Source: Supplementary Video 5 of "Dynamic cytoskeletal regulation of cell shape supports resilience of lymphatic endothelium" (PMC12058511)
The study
The authors examine the endothelial cells that line lymphatic vessels in the mouse ear skin, comparing the blind-ended capillaries that take up tissue fluid with the collecting vessels that carry it away. They look at cell shape, cell-cell junctions and the cytoskeleton, using fixed tissue, imaging in living mice, gene deletion and cultured cells.

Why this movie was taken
It is part of the description of F-actin in living lymphatic vessels. It shows a dermal collecting vessel at the area of a valve in a sedated 9-week-old LifeAct-EGFP; Vegfr3-CreERT2 albino mouse. Tamoxifen at 6 weeks switched on LifeAct-EGFP, which marks F-actin (shown in grey; brighter means more signal), in lymphatic endothelial cells. The lymphatic smooth muscle cells are not labelled. Single panel, two-photon imaging, maximum projection of a Z-stack, 32.29 s per frame, 14 min 31 s in total; the printed clock is min:s. Time-lapse videos were stabilised and drift-corrected. Scale bar 50 µm.

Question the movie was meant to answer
How is F-actin arranged in the endothelial cells of a collecting lymphatic vessel, and what, if anything, happens to it over minutes?

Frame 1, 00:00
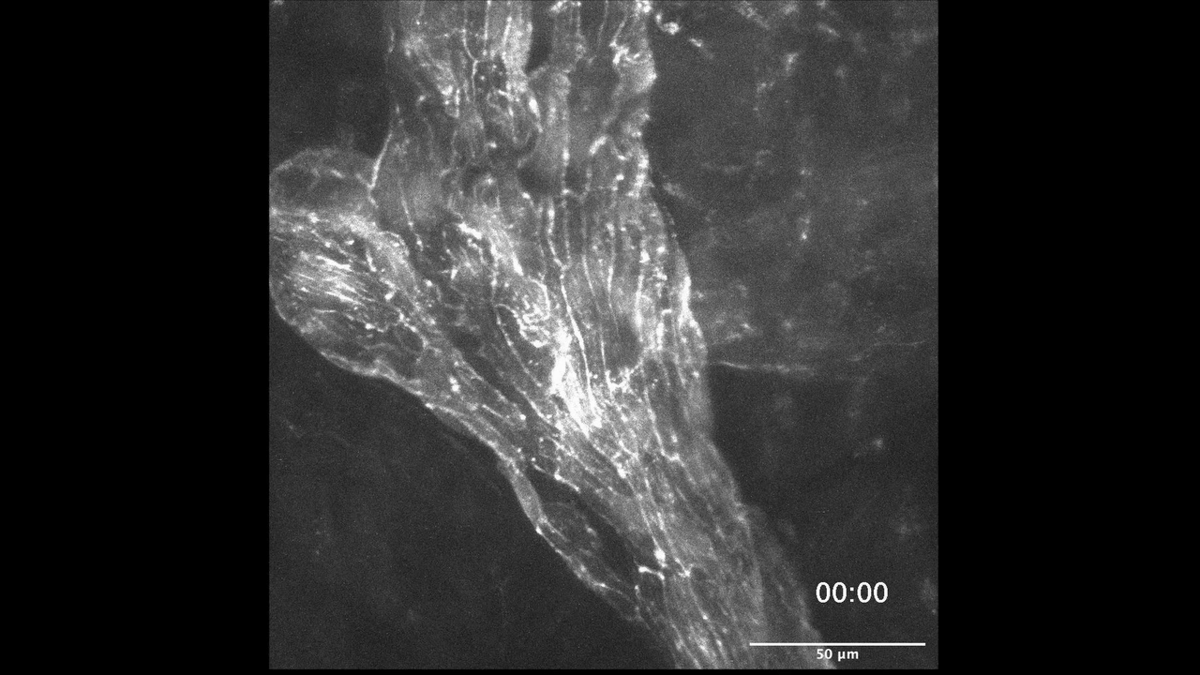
This collecting vessel carries lymph away from the ear skin, through a tube of lymphatic endothelium wrapped in contractile smooth muscle. In collectors generally, the muscle pumps in phases and two-leaflet valves, made of endothelial cells over a matrix core, close against backflow. The endothelial cells must therefore stay sealed while stretch, shear and pressure change. Cortical actin anchors their junctions, and contractile bundles can bear load along the cell. LifeAct-EGFP reports F-actin in the endothelium only, so any muscle contraction would appear indirectly, as movement of the wall. The movie asks whether this actin is a fixed scaffold or is remodelled within minutes.

At the start, the endothelial cells are elongated along the vessel, their probable borders traced by long, fairly straight, near-parallel F-actin lines, with little of the deep lobing known from capillary cells. F-actin is densest in a bundle mid-vessel, next to a curved, ribbed patch; these probably belong to the valve leaflets or their insertion, although the projection stacks both walls and leaflets together. In the bulge on one flank, possibly a valve sinus or a branch, parallel fibres resemble stress fibres. Actin puncta dot many cells. One frame cannot show which of these structures are stable.

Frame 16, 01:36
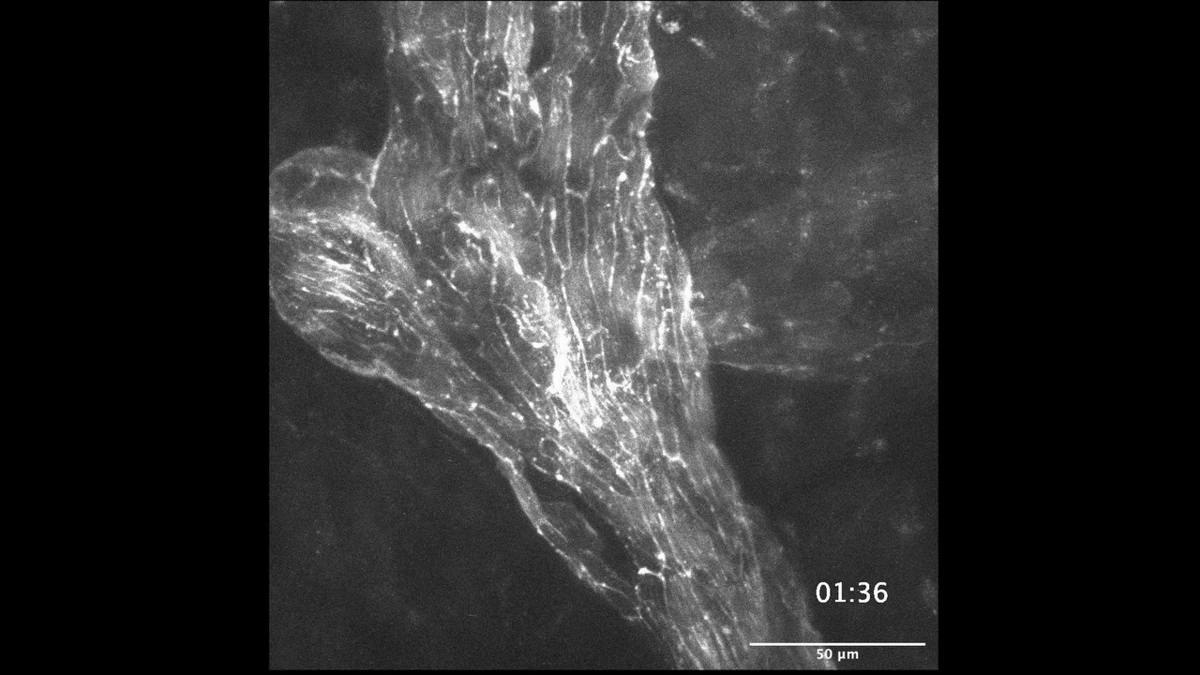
Over these 96 seconds the endothelium keeps its cell arrangement while finer F-actin changes in appearance on top of it. The long, probably junctional lines and their branch points in the middle of the vessel hold their places, as do the dense mid-vessel bundle and the parallel fibres of the bulge, so neighbouring cells have not visibly exchanged contacts.

Finer actin is less fixed. Near the flank opposite the bulge, a broken row of puncta becomes a longer, more continuous beaded line below a bright spot. A faint actin arc past the end of the dense bundle sharpens into a small ring, roughly 6 µm across, short curved strands emerge across the bundle, and the rim of the ribbed patch becomes less distinct. These changes are gradual and touch many cells together, so a slow shift of the tissue in depth explains them at least as well as local actin assembly and disassembly.

The wall opposite the bulge creeps outward by about half a micrometre, the reverse of a constriction. Pumping is not excluded: each picture blends about three successive scans, roughly 1.5 min, so contractions lasting seconds would be averaged out.

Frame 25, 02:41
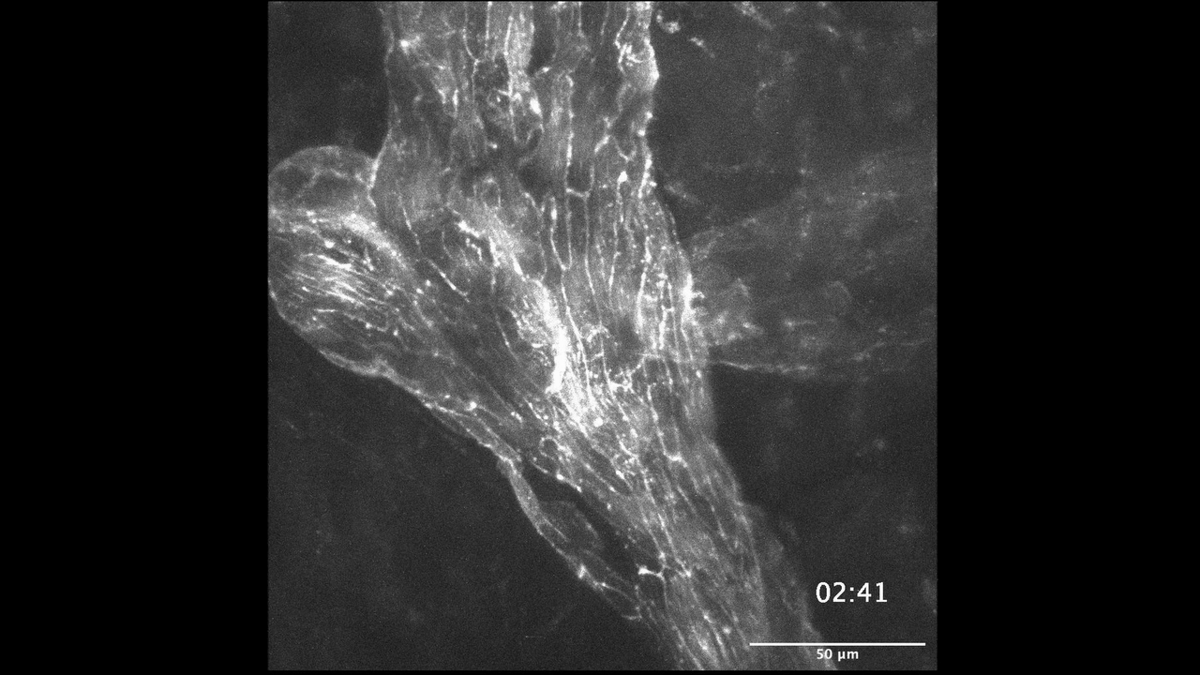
The endothelium keeps the same cell layout for another minute, while a slow shift in depth probably changes which thin F-actin structures are in view. The long, probably junctional lines beside the valve area, their branch points and the dense bundle stay in place, and so do the bulge's parallel fibres, so cell contacts and the main load-bearing cables appear to outlast this interval.

Near the bulge, a short oblique line becomes more continuous and brighter by 02:09 and stays so, as F-actin along a cell border would look when it comes into view or gains actin. Further along, several fine lines and puncta fade, and the ribs of the patch blur into a smoother sheet by 02:41. Beyond the opposite wall, a faint structure with its own edges, probably a second LifeAct-labelled vessel at another depth, brightens steadily. Gain in one place, loss in another and change outside the vessel together point to tissue movement more than to actin turnover in many cells at once.

The small actin ring persists, so it is not momentary flicker. No clear contraction is visible.

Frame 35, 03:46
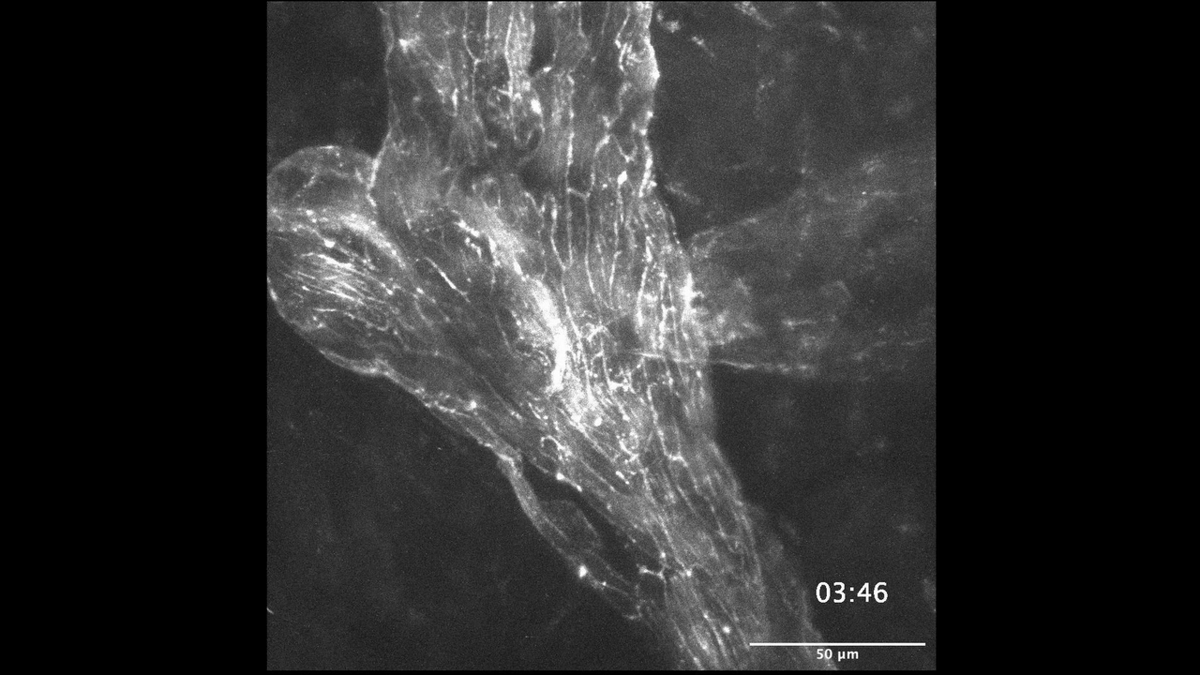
The endothelium still holds its cell layout while fine F-actin changes beside the dense mid-vessel bundle and past its end. The small ring is by 03:46 an open hook, whose one limb continues into a beaded tail, and its arch grows brighter. Cortical actin may be assembling there, as at a membrane ruffle or a curved stretch of cell border; nothing here shows vesicle uptake.

Most other changes look like the same slow shift in depth. The oblique line near the bulge stays bright and sharp while its fainter continuation fades, the lower part of the dense bundle becomes more diffuse, and short curved strands become distinct under the ribbed patch. At the same time the probable second vessel beyond the opposite wall becomes clearer, and a thin strand from its edge now crosses that wall. Actin turnover in single cells would not be expected to change structures inside and outside the collector together.

The long junctional lines, the bulge's parallel fibres and the vessel outline remain in place, again suggesting stable contacts and load-bearing cables.

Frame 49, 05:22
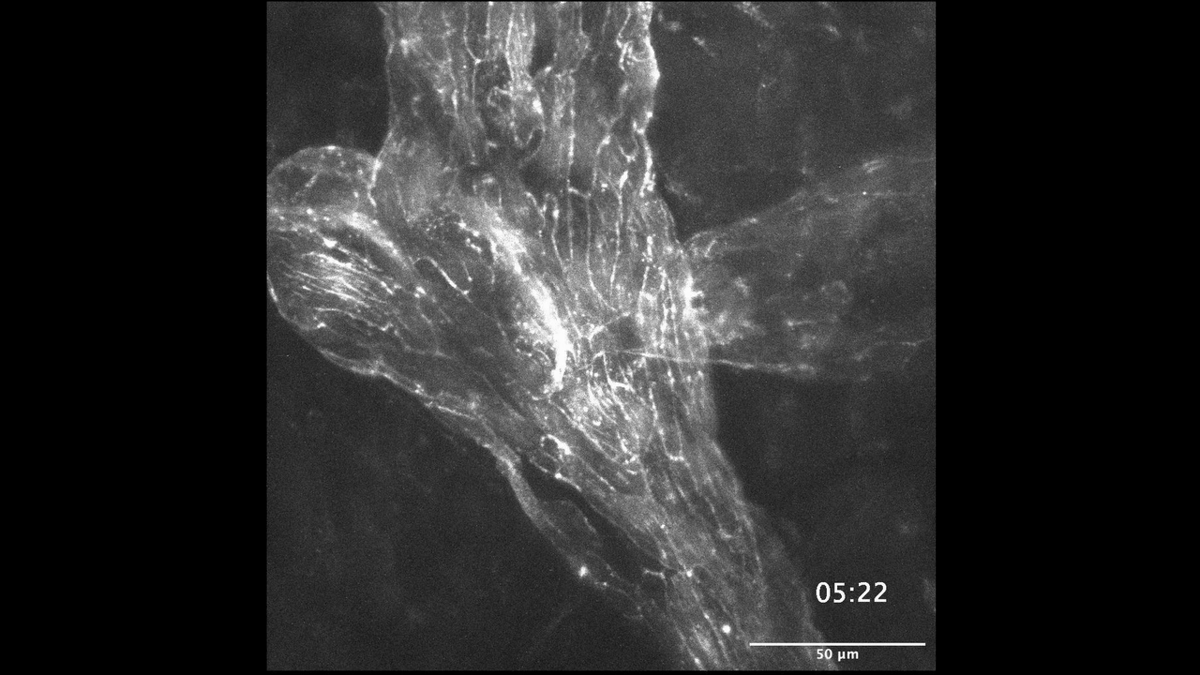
The endothelium gathers F-actin at one small site, the open hook beside the dense bundle, inside an unchanged cell layout. The hook's curved part persists and one limb thickens; its signal rises by about a tenth while the surrounding signal falls by a similar fraction. That local gain is hard to explain by a general change of view and fits cortical actin accumulating at a cell edge or fold, although its function is not shown.

The oblique line near the bulge gains a curved cap at one end and a short upturned hook at the other, while its middle stays put. Because the probable second vessel beyond the opposite wall keeps sharpening in step, more of one curved cell border may simply be coming into view; new assembly is possible, but less supported. A bright spot on the nearby flank fades gradually, from actin loss or the same movement.

Below the bundle, diffuse signal resolves into fine, roughly parallel strands, and a slanting strand beside the ribbed patch lengthens, again as expected if wall or leaflet layers shift. The long junctional lines and the bulge's fibres persist, with no evident constriction.

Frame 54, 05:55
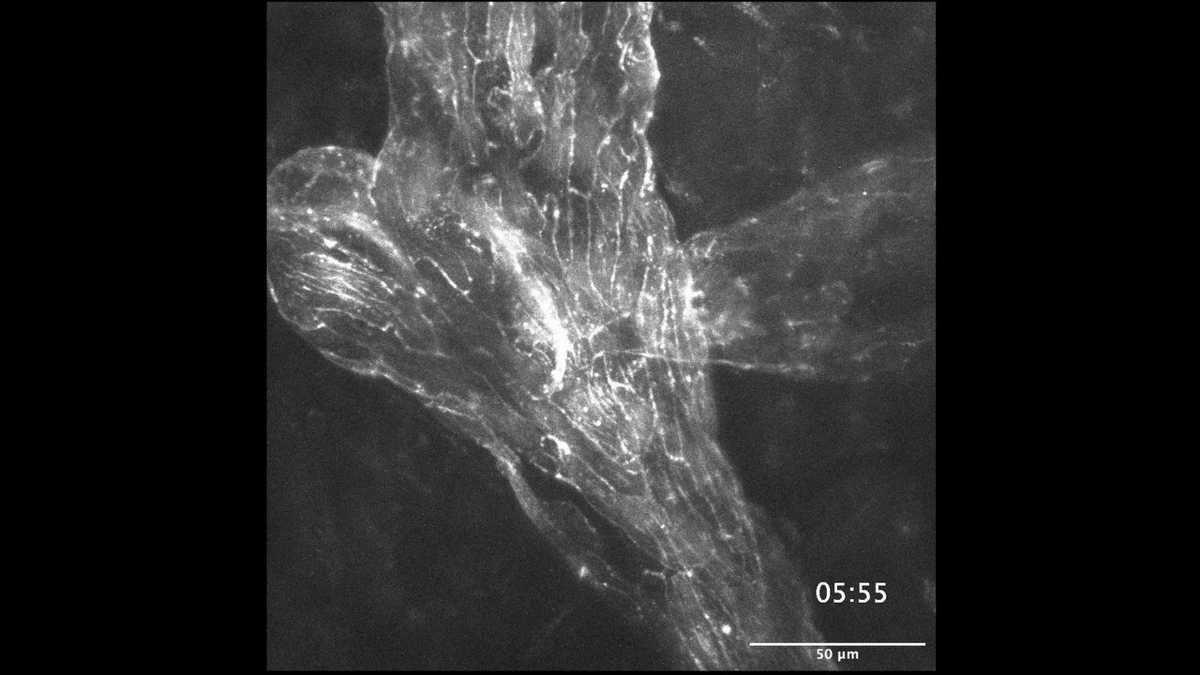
The endothelium changes little over this single 32-second step, and its recently changed actin structures hold their shape. The oblique line near the bulge keeps its curved cap and upturned hook, and the thickened limb of the open hook beside the dense bundle stays bright. This says less about lifetime than it seems to: each picture blends about three successive scans, so these two share most of their data and even a fast change would look muted. LifeAct also reports the amount of F-actin, not the age of its subunits.

Below the dense bundle, a few puncta and short strands among the fine fibres shift slightly in shape and brightness, too little to separate actin turnover from flicker or a small change in depth. The long, probably junctional lines, the bundle and the bulge's fibres stay in register, with no large leaflet displacement or sustained wall constriction.

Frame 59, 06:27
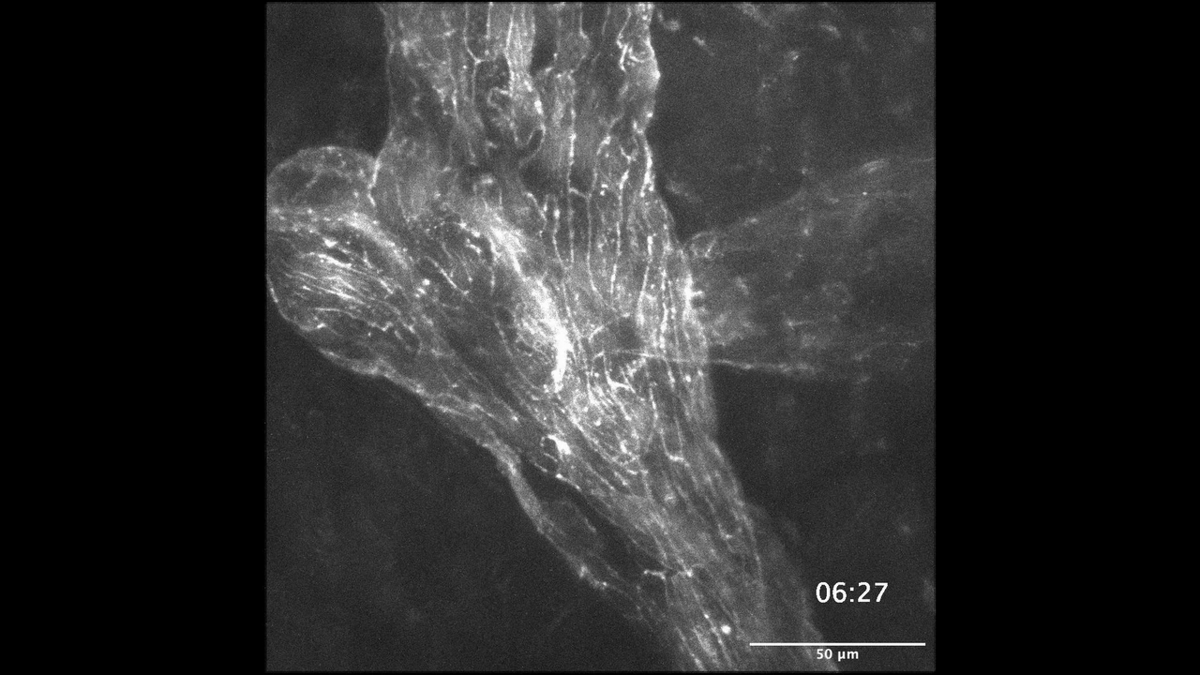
The tissue probably begins an abrupt shift in depth, because F-actin patterns change across many cells inside and outside the collector at once. Between the bulge and the open hook, long fine strands appear over a formerly smooth, dim territory, resembling the lines seen there in the first minutes. The dense mid-vessel bundle loses some of its solid upper part, the bright band along the bulge's edge becomes more diffuse, and the probable second vessel beyond the opposite wall dims by about a tenth. The old pattern fades in place as the other is overlaid on it. A sudden shift would look like this when each picture blends about three scans, so many cells need not be assembling aligned filaments together.

The oblique line near the bulge keeps its middle, but its curved cap fades and its upturned hook breaks into separate short strands; this is more likely the old view being diluted than those structures disassembling. The open hook beside the bundle stays bright, and the walls hardly move sideways, so a contraction is unlikely as the cause. Settling of the sedated tissue or a change of focus could produce it; neither is recorded.

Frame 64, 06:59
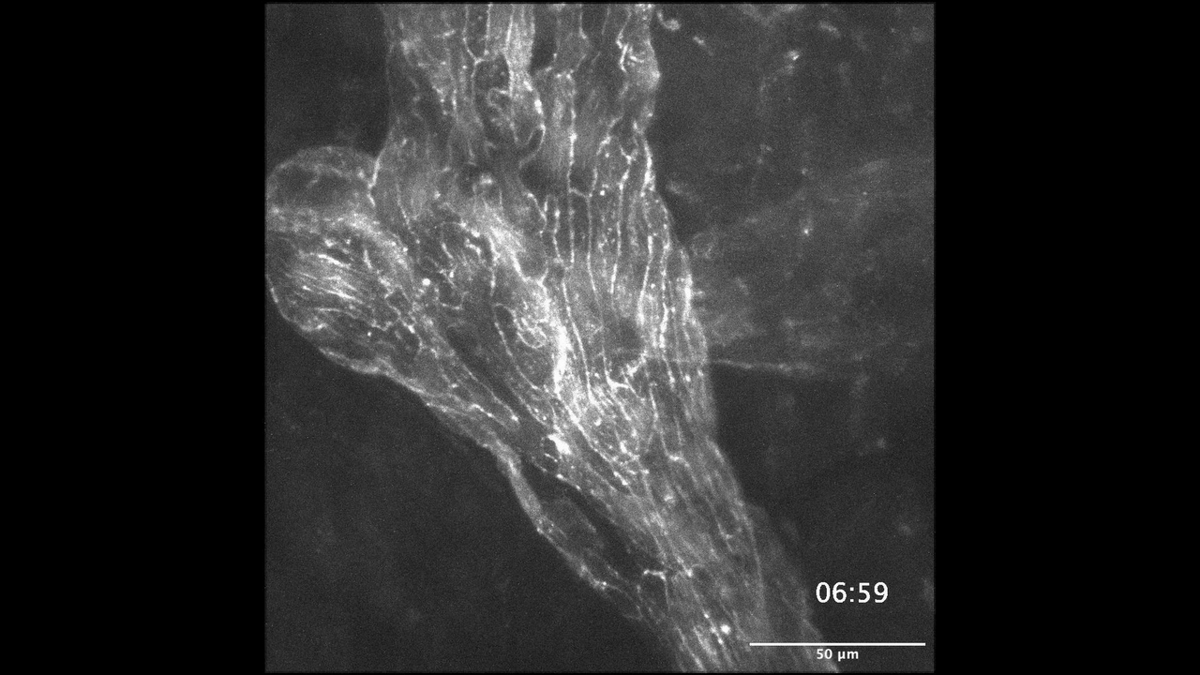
The collector endothelium comes further into an earlier view, as the abrupt depth shift that began at 06:27 takes over more of each blended picture. Continuous beaded F-actin lines appear along many cells between the bulge and the dense mid-vessel bundle, and they lie where similar lines and ribs lay in the first two minutes. They are therefore more likely existing cell borders returning to view than newly built cables. The bundle itself opens into a finer network with a small loop on its flank, again near the earlier ribbed patch.

The probable second vessel beyond the opposite wall dims by the same amount as in the previous step, and the thin strand crossing that wall loses most of its inner part. Movement of the whole tissue relative to the imaged depths explains this better than motion of a leaflet alone.

The oblique line near the bulge gives way to curved segments that also resemble the early view, so its disappearance is not evidence of disassembly. The thick limb of the open hook stays bright through the change, which supports a real gain of F-actin there. The junctional lines farther along the vessel and the outline hold their positions, with no sign of cell rearrangement or sustained constriction.

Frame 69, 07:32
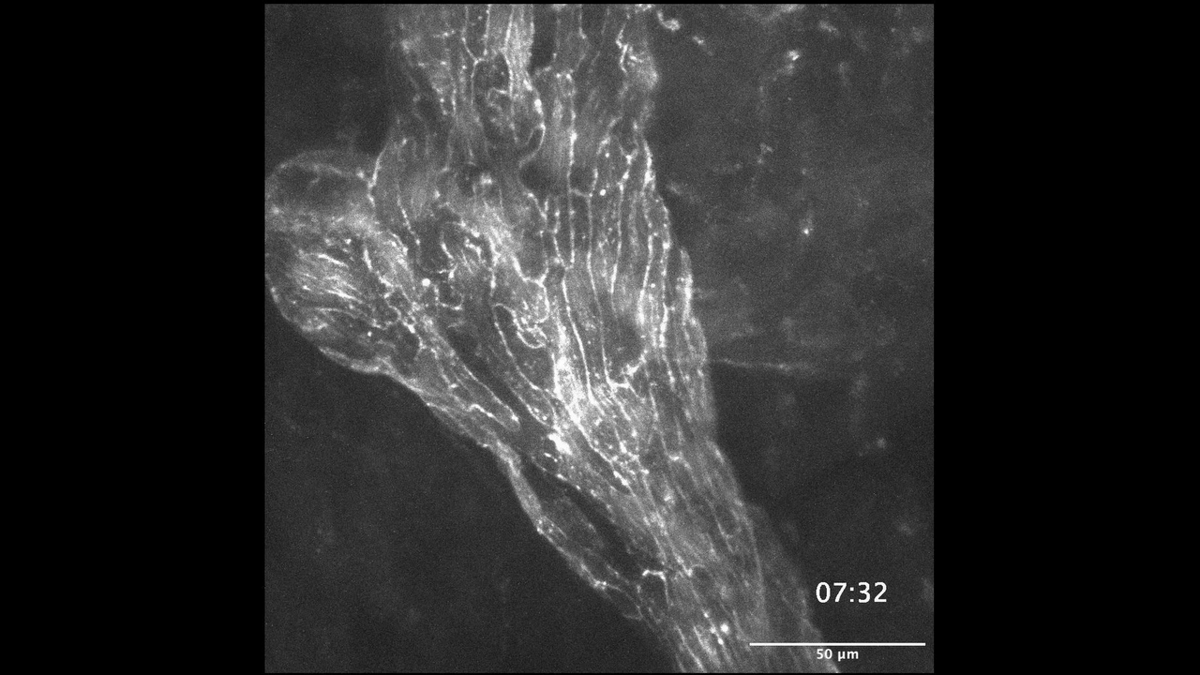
The collector now shows its earlier layer of endothelium fully, and the change since 05:55 is best read as one abrupt depth shift rather than a slow one. It took three equal steps to appear, as a single jump would when each picture blends about three scans. Between the bulge and the dense mid-vessel bundle, two beaded F-actin lines sharpen and meet at a tapered tip, as the outline of one spindle-shaped cell would; the same apex was visible in the first two minutes. The small loop on the bundle's flank resolves into a convoluted, beaded contour where the ribbed patch had been, possibly a lobed or folded stretch of border.

The bundle's upper part loses its solid look while the network below stays bright, so much of its density may have come from overlapping wall and leaflet layers. The rim of the bulge and the probable second vessel beyond the opposite wall dim together, which local actin disassembly would not readily explain.

The walls keep their spacing across the jump, which argues against a contraction, and the long lines and the bulge's fibres persist. The thick limb of the hook is far brighter than at 00:00–01:36 in a broadly similar view, so F-actin probably did accumulate there.

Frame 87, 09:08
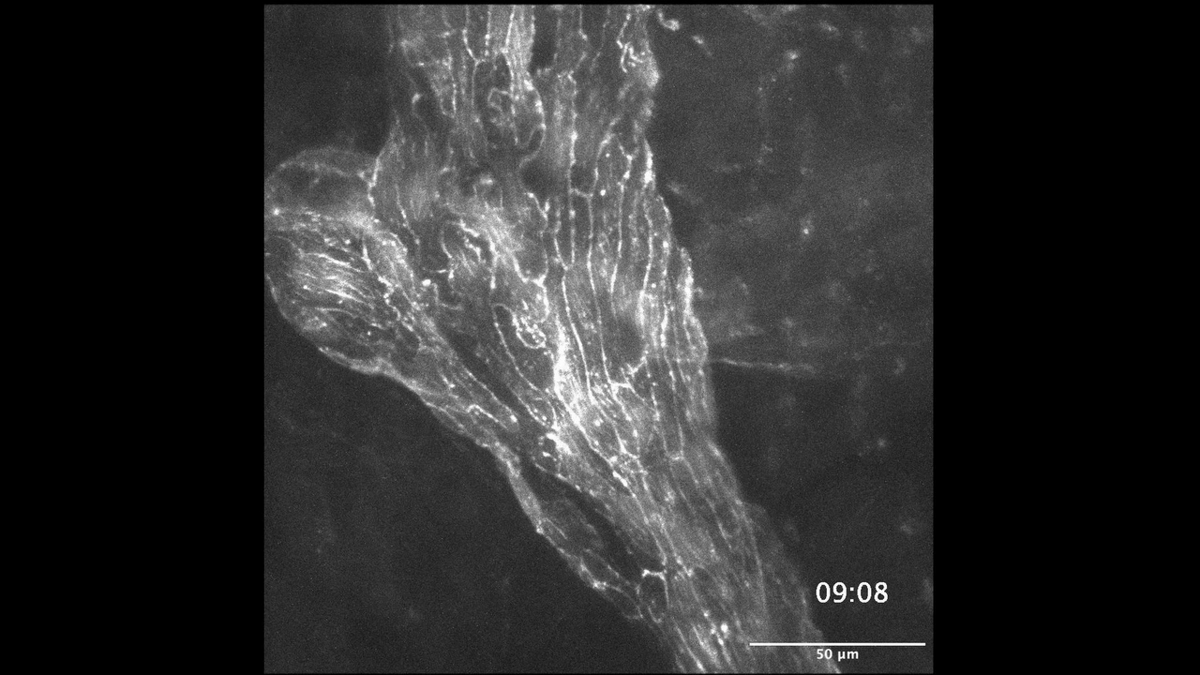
The endothelium is seen in a steadier view, so local F-actin can be judged again against stable cell borders, although a slow drift in depth continues. The two lines meeting at a tapered tip and the long lines beside the dense bundle keep their shape for 96 s, as expected if they are junctional actin that was there all along.

The convoluted contour on the bundle's flank becomes by 08:36 a brighter cluster of small loops and puncta, and stays so at 09:08 while the smooth border next to it hardly changes. This could be local cortical assembly at a ruffle or overlapping cell edge, or a folded border rising into better view; one layer among several cannot decide it. Past the bundle's lower end, puncta and a small dark gap become clearer beside the thick limb of the former hook, which stays bright.

Beaded signal sharpens along the bulge's upper edge, and the strand outside the opposite wall brightens again, showing that depth is still changing. The bulge's fibres keep their orientation, with no clear constriction.

